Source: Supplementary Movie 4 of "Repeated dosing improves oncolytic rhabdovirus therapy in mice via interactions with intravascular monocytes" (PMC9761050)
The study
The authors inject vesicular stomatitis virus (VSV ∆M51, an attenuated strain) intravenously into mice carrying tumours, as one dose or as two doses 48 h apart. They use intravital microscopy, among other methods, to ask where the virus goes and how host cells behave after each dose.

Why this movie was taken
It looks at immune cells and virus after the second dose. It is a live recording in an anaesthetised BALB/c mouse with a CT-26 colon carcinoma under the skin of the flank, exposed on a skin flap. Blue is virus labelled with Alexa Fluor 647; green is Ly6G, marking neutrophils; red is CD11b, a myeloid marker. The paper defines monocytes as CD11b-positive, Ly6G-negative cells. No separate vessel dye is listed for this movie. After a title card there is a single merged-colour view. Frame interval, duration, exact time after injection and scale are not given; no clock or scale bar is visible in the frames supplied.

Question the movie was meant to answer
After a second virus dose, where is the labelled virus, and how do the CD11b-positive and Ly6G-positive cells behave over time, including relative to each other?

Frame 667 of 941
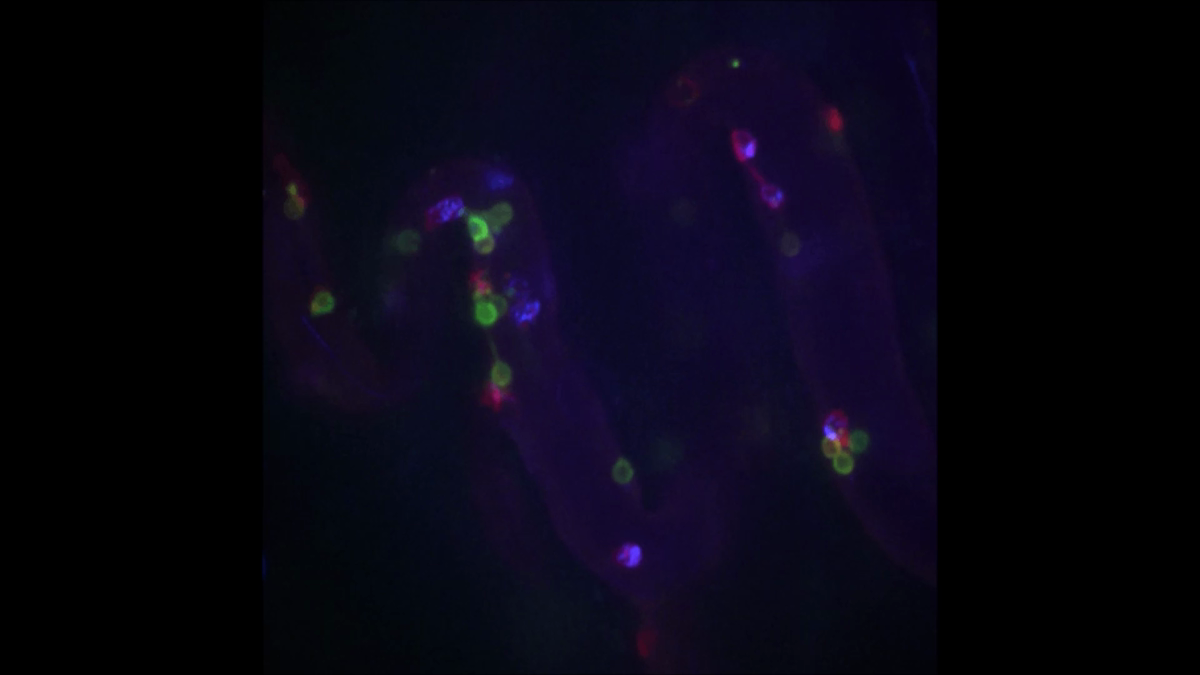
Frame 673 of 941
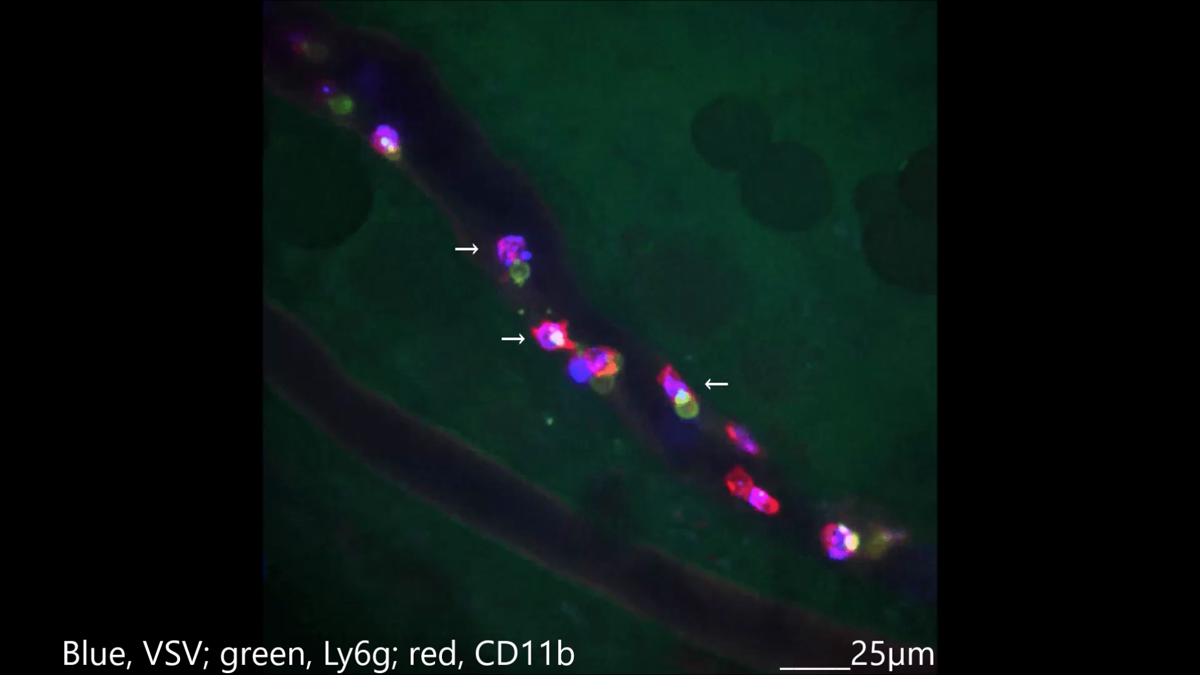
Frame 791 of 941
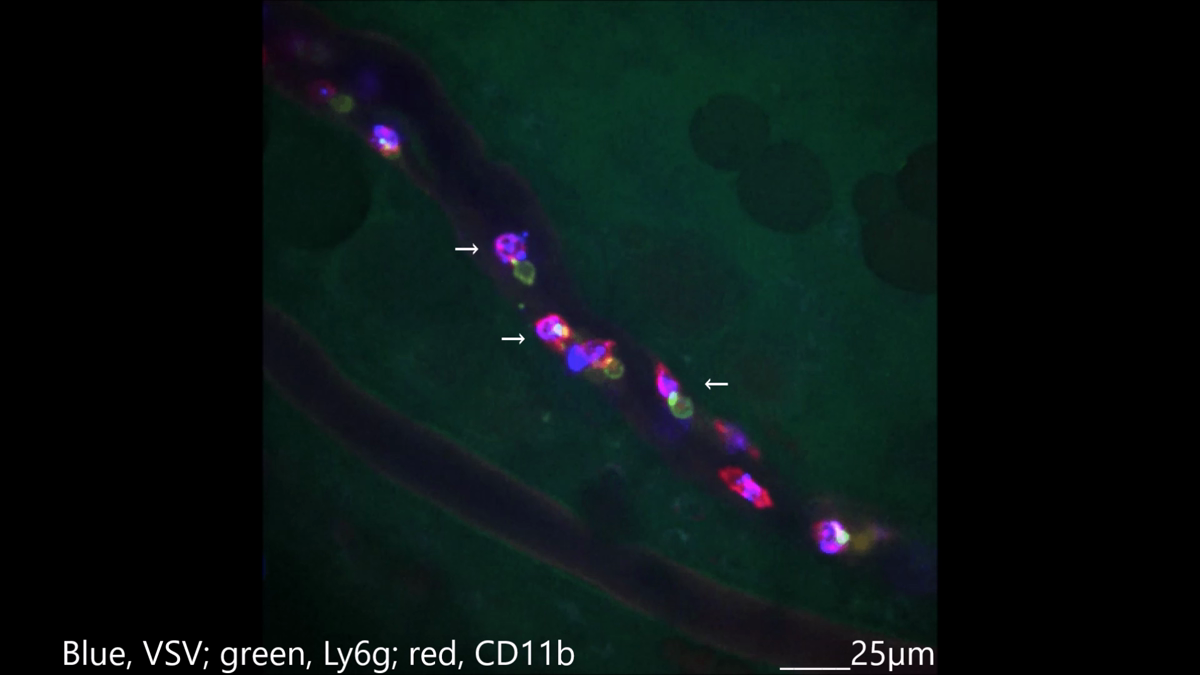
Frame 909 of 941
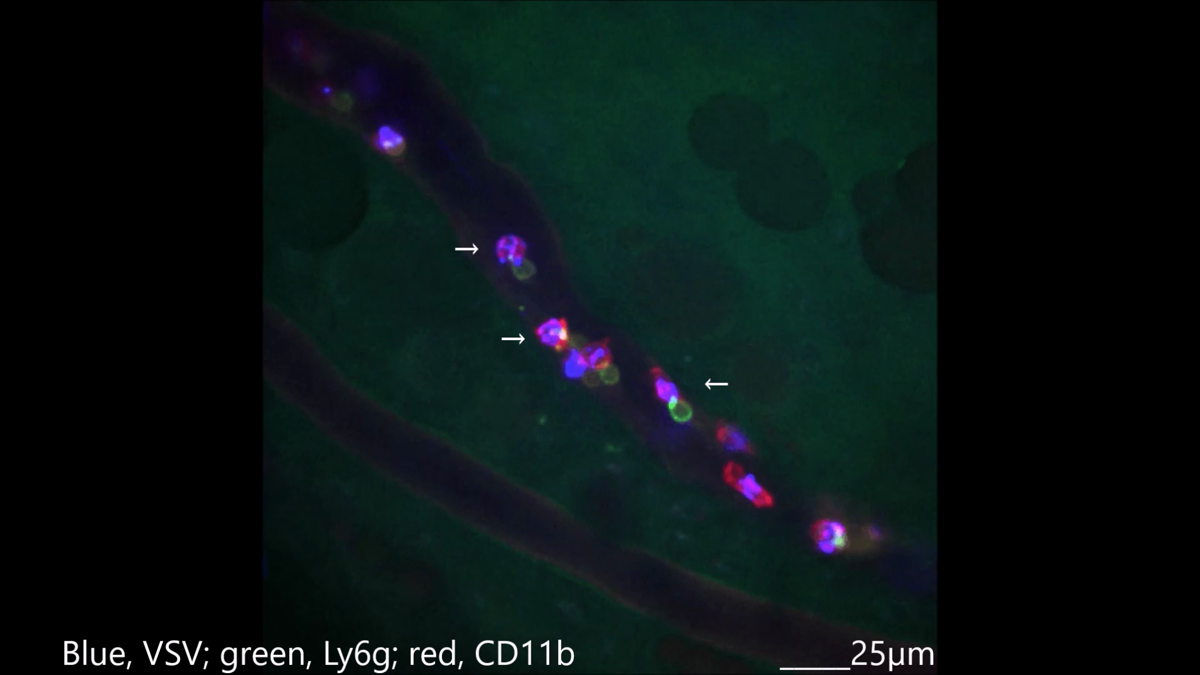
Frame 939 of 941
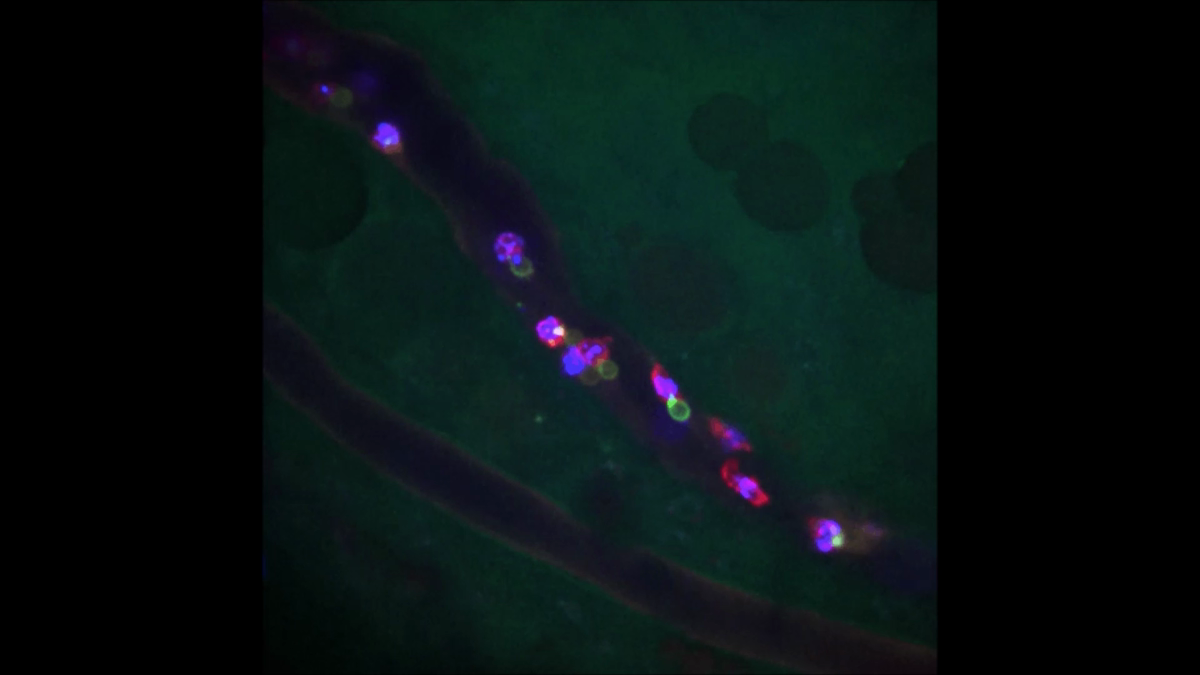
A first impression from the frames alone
Some virus-bearing 'monocytes' hold a compact Ly6G-positive body with no separate neutrophil ring. Frames: bright spots combining virus, CD11b and Ly6G lie within these cells' outlines and persist, while no intact Ly6G-ringed cell is clear beside the spot as it is in the right-hand group. Established: monocytes and macrophages can engulf dying neutrophils or nibble their membrane. Inference: these spots may be swallowed neutrophil material, so some lasting 'interactions' could be late stages of uptake; alternatively the cells are neutrophils with capped Ly6G, and the CD11b-positive, Ly6G-negative definition does not cleanly fit them. This goes beyond the shared-spot reading in the notes because it concerns cells without a visible partner.

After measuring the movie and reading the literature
Monocytes keep neutrophil-marker patches after neutrophils detach
In mouse tumour vessels after a second virus dose, five of eight virus-loaded monocyte-like cells in one field carried a bright patch of neutrophil marker, usually where a neutrophil touched them, and in one cell of the other field such a patch stayed behind after the neutrophil moved off, which points to transfer of surface material rather than swallowing of whole neutrophils.

What cannot be tested comes first. The movie has no z-stacks, no genetic neutrophil label, no death marker and no antibody-free control, so 'inside the monocyte', 'dying neutrophil' and 'antibody-driven' all remain unproven.

The bright Ly6G patches are real. In field 2, 5 of 8 virus-loaded CD11b+ cells have one, four of them in at least 82 of 88 distinct images. They are not virus or CD11b spill: 4 of 4 patch-free bright red-and-blue blobs have green of only 34-38.5.

The claim that these cells lack neutrophil partners mostly fails. The upstream and middle cells have dim round partners on the patch side; 1 of the 3 named cells, the downstream one, does not. Across the field, 4 of 5 patch cells have an attached neutrophil-like object, and 4 of 5 cells with such an object have a patch. These are eye counts in one field. Only 2 of 5 patches are enclosed by monocyte signal in the plane (coverage 1.00 and 0.92); the other three are at an edge (0.58, 0.58, 0.33).

The most telling case is in field 1. An arrowed monocyte begins with a bright patch at its neutrophil contact. One bright neutrophil leaves and the patch remains. A dim but intact neutrophil then separates, while granules of Ly6G lie over the monocyte's virus mass. At frame 571 their green (81) is twice that of a neighbouring, bluer virus cell (42), so this is not spill; by frame 631 it no longer exceeds that control. This is one cell, with an uncertain donor, but it is what patch transfer would look like and is not what whole-cell engulfment would look like.

Evidence against a general rule: the cluster has a partner but no strong patch; free and virus-touching objects in field 1 did not differ automatically; Movie 2 part 3 shows monocytes touching neutrophils without patches. Size does not exclude a shrunken neutrophil in the downstream cell.

I therefore favour contact patches with partial transfer (0.55), then surface caps alone (0.20), then engulfed fragments (0.13). Fc-receptor biting of antibody-coated membrane is an established possibility and was injected anti-Ly6G here, so the label may cause the event.

The paper counts the contacts (Fig. 4f) and shows this very cell at one time (Fig. 4g), but does not mention retained Ly6G; Supplementary Figs 3e and 4c do not show it. Biting of antibody-coated cells is known (PMC12716991, PMC3777198). What is left as new is one live example on a virus-loaded intravascular monocyte.

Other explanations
1. Surface cap or uropod of an intact neutrophil, nothing transferred (0.20). For: right-hand and upper arrowed cells, patch continuous with a ring, coverage 0.33-0.58. Against: patch stays after the neutrophil separates in field 1; satellite granules in 1 cell, the middle one.
2. Engulfed fragment or small dying neutrophil (0.13), chiefly the downstream cell. For: rounded, no attached partner. Size does not rule it out: patch equivalent diameter is up to 6.4 um early (bloomed) and 4.1 um late, while free neutrophils measure about 22 px, roughly 6-7 um (field-1 scale read only approximately). Against: coverage only 0.58; no engulfment seen; partners persist in other cells.
3. Virus-loaded cells are neutrophils with capped Ly6G (0.06). Against: Ly6G is near background over the rest of each cell. Lineage cannot be proved from CD11b and Ly6G alone.
4. Antibody/virus immune complexes or aggregates (0.04). For: virus shares some patches. Against: 2 of 2 elongated virus cells without partners have none.
5. Bleed-through or display artefact (0.02). Against: checks.

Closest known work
Nearest opened: PMC12716991 (passages): macrophages take antibody-positive bites from opsonised cells 3-4 times more often than whole phagocytosis. Same: antibody-labelled bites from a cell that survives as a separate cell. Differs: cultured macrophages and T cells.
PMC3777198 (passages, review): Fc-receptor trogocytosis, best known in monocytes/macrophages; transferred antigen enters the cytoplasm. Differs: authors' model is T cell to neutrophil in vitro.
PMC7265525 (passages): lists, untested, internalisation or FcgR+ cells acting on Ly6G/anti-Ly6G as causes of low surface Ly6G. Differs: depletion, cytometry, no imaging.
PMC6071013 (passages): same imaging approach, CT-26 vessels, BV421 anti-Ly6G; not described in passages read.
PMC9761050 (source): contacts only.
PMC9358840 (abstract only, not opened): neutrophil is the biter.
Left as new: live view of Ly6G left on a virus-loaded intravascular monocyte after neutrophil detachment, n=1 cell.

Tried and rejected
Bleed-through from virus/CD11b: rejected. Patch shrinkage as digestion: rejected (happens in the right-hand pair; clipped display). 'Patches are too small to be neutrophils': I withdrew this after measuring sizes. 'Patches lie wholly inside three cells': withdrawn for the downstream cell (coverage 0.58). Automated Ly6G peak/median, free v virus-touching objects, field 1: no difference in median (1.39 v 1.39), merged cells and text included. Movie 2 automated search: biased against green-dominant pixels; median green inside red cells 2 in part 3; high values are mainly part 2 carry-over, plus a few part-3 values of 30-48 in virus-bearing cells near neutrophils and one small unresolved object (184, frame 1051). Movie 2 part 2 has a Ly6C+ cell touching a neutrophil with mixed colour at the contact, without virus. White arrows contaminated a check positions and were masked later. Searches found no report of this; weak evidence of absence.

